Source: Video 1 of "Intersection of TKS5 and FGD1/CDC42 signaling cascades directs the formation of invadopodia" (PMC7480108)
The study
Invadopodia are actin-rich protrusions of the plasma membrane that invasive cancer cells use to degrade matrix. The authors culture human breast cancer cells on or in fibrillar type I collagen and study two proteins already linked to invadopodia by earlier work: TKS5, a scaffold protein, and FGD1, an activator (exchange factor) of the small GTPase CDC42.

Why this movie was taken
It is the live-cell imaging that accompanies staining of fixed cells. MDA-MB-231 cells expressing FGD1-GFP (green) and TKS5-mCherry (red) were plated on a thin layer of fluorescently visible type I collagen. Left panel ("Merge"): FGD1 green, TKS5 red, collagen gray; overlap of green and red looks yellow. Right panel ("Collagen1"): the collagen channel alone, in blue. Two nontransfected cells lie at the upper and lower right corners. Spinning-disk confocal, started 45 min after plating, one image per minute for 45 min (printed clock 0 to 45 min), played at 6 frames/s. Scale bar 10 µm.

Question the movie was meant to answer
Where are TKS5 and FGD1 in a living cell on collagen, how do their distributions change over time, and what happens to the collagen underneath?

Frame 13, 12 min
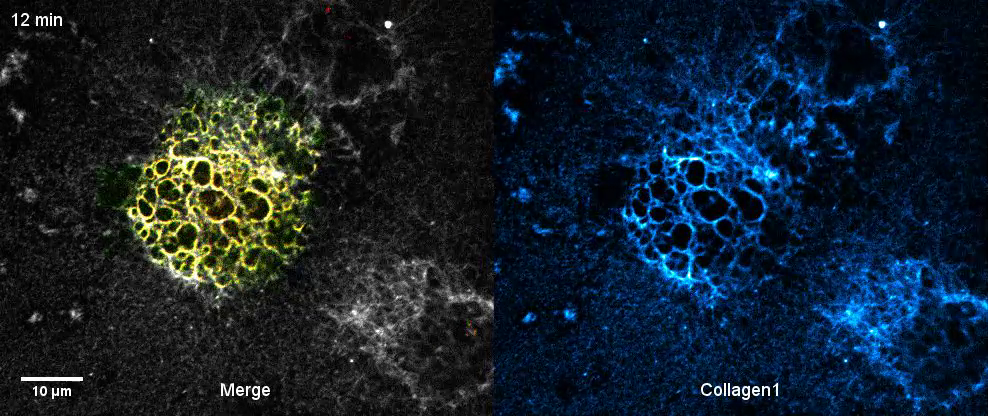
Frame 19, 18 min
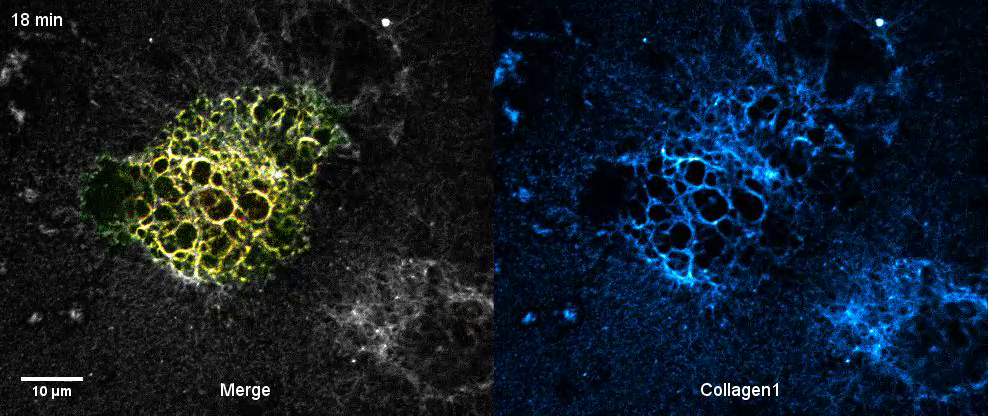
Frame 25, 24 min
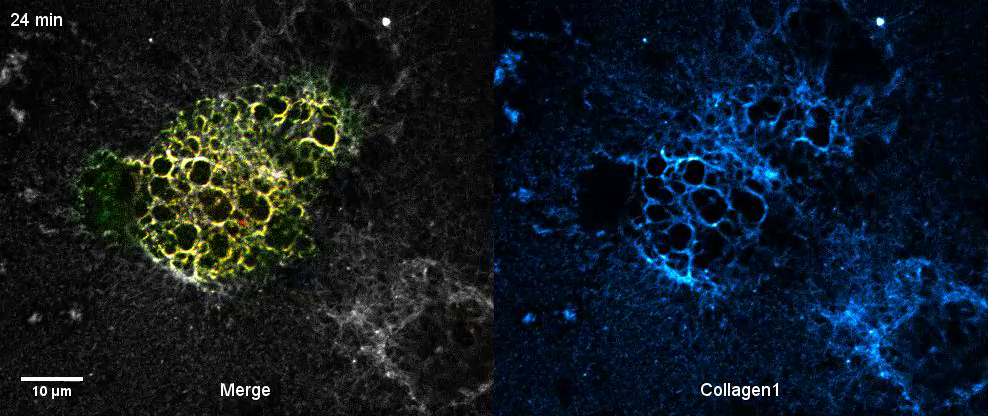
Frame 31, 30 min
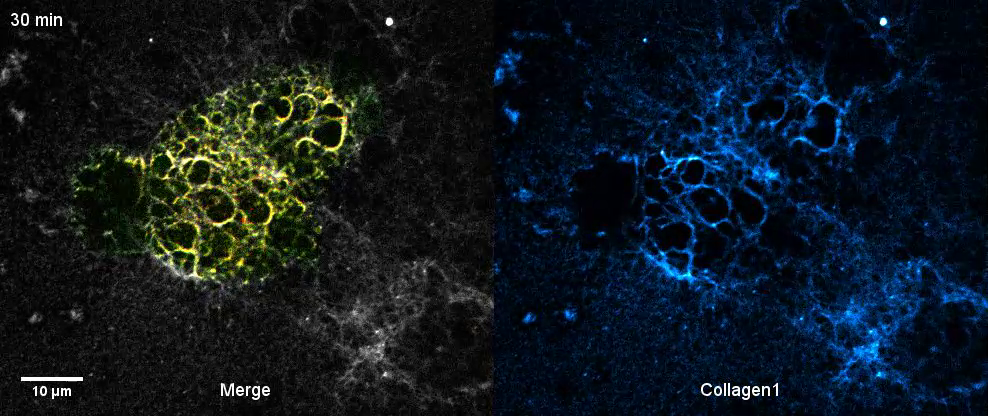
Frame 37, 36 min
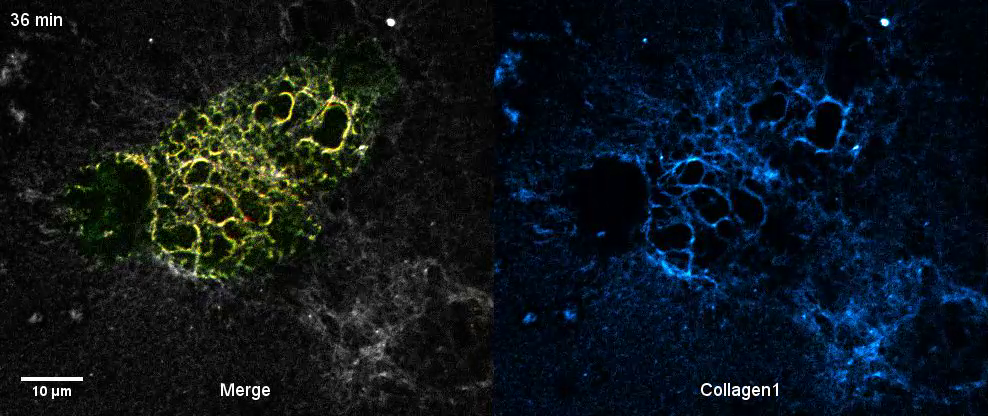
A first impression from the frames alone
Collagen clears under the left lobe without a packed outer rim or a TKS5 ring. The frames show a dark patch under the left lobe that starts before the lobe returns and grows to about 15 µm. Other holes have bright collagen rims all round, lined by both proteins. Here a thick rim forms only on the side facing the cell body, while the outer side fades into felt with no visible pile-up. If fibrils were only pushed aside, some packed collagen should be expected outside. Digestion, pressing down in z, uptake, or one-sided sweeping toward the body are inferred alternatives. This may be a second way of clearing collagen in the same cell.

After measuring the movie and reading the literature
Collagen hole packed only on its inner side
Beneath one lobe of one breast cancer cell a 15-micrometre hole opens in the collagen with a packed rim only on the side facing the cell body; nothing piles up outside, some fibres seem to be dragged inward when the lobe first retracts, the inner wall later moves toward the body, and where much of the collagen goes in between is untested.

First, what cannot be settled: there is no z-stack, protease inhibitor, cleaved-collagen stain or second movie. Everything below is one lobe of one overexpressing cell, and where the missing collagen went is untested.

MDA-MB-231 cells open pores in fibrillar collagen by cutting fibres and pushing them with curved, TKS5-rich invadopodia. The reader noticed that the hole under the left lobe has packed collagen only on its inner side. The pixels agree. The hole grows from 5-8 to 160-180 µm². At frame 44 the inner wall reaches 5-6 times felt, the outer side 1.1-1.6. TKS5 is about sevenfold higher at the inner wall; the outer margin keeps sparse TKS5/FGD1 puncta. The upper-right hole has a full rim, so this is 1 of 2 holes under lobes, and ordinary rings are uneven too.

Outward pushing alone fails: about 67 units should have gathered outside, none did, and most outer felt stayed still.

The lobe is present in frame 1, withdraws, and returns in frames 9-10; about half the patch's collagen goes while it is away. During withdrawal 14 of 56 tracked patches move bodyward, against 0 of 72 and 0 of 80 in felt to the west and south. That suggests some inward dragging. But the accompanying mass balance depends on band width, and 18% of 299 bands elsewhere match it, so conservation is not shown. From frame 9 to 28 the hole spreads and swallows small rings; no band recovers the loss in 9 of 9 settings. In frames 28-46 the inner wall moves bodyward at 0.36 µm/min with TKS5 on its hole side in frames 36-44 only; its gain (30-77) roughly matches the hole's loss (60-72).

A separate TKS5-independent mode is not needed. Sweeping toward the body, one of the reader's alternatives, fits the late phase and part of the early one. The middle loss is probably proteolysis (inferred), but body collagen fell 42-53% beyond bleaching, so movement out of the slice remains a serious rival, weakened by darkening with the lobe gone.

Nearest is PMC6814785, which already has curved pushing, rupture and TKS5 on the concave side. Fig. 3D prints this cell and the text says fibrils are cleared away from the cell body; the asymmetry is not described. What is left as new is a sequence at one lobe, of modest interest.

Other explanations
(a) A second, TKS5-independent clearing mode: about 12%. For: the W edge advances with little TKS5 and no pile-up. Against: TKS5 puncta are present there, the inner wall is TKS5-rich, and an ordinary interior ring also lost about 70% of its disc signal (2.02 to 0.63). Untested: no TKS5 knockdown under a lobe.
(b) Collagen pressed below or lifted out of the slice as main cause: about 20%; as contributor, more. For: body collagen falls 42-53% beyond bleaching; missing signal is not missing mass. Against: the patch darkened with the lobe away; an aggregate in the hole stays within 2 px and fades like felt (261 to 129), though it may be stuck to the glass.
(c) Outward pushing alone: under 3%. The W band should gain up to 67 units and gained none; the same kind of band shows packing round the upper-right hole (hole 42 to 7, 10 px rim 112 to 130, f26-f31) though that rim later falls to 106.
(d) Bleaching, display scaling or shading: under 5%; the hole differs from adjacent felt in the same frame.

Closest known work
NEAREST: PMC6814785 (opened in part; same lab, cells and assay). Same: bow- or ring-shaped Tks5 invadopodia, radial expansion 0.16 µm/min, Tks5 on the concave side (49 of 54), rupture and recoil, clearing under cells with fibres bundled at the edge. Differs: our wall moves about twice as fast (0.36 µm/min); the passages read have no one-sided 15 µm hole under a lobe and no retraction-linked start.
PMC8425857 (opened in passages): invadopodia push and bundle fibres; starved cells degrade with little remodelling, TKS5-dependent.
PMC8130409 (review, opened in passages): rings or ring segments, cleavage plus pushing.
Left as new: the sequence at one lobe and the lack of outer pile-up. Searches for inward dragging by a retracting lobe gave no close match in abstracts; pulling of matrix by protrusions is established knowledge, from memory.

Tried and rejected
Early mass conservation, first taken as support, was tested with 3 references, 3 widths and 299 displaced bands: it depends on width and does not stand out, so it is withdrawn. The whole-movie balance hid phases. Of the first 13 tracks only 1 moved clearly; the denser set gives 14 of 56, with overlapping windows, so not 14 independent events. The ring controls in a check had a mis-centred upper-right ring, redone in a check. The row-based edge tracker failed before f17. The wall peak finder can pick a neighbouring wall before f36. The hole aggregate is only a weak focus check. The earlier figure of about 40% body loss used one reference; the range is 42-53%.

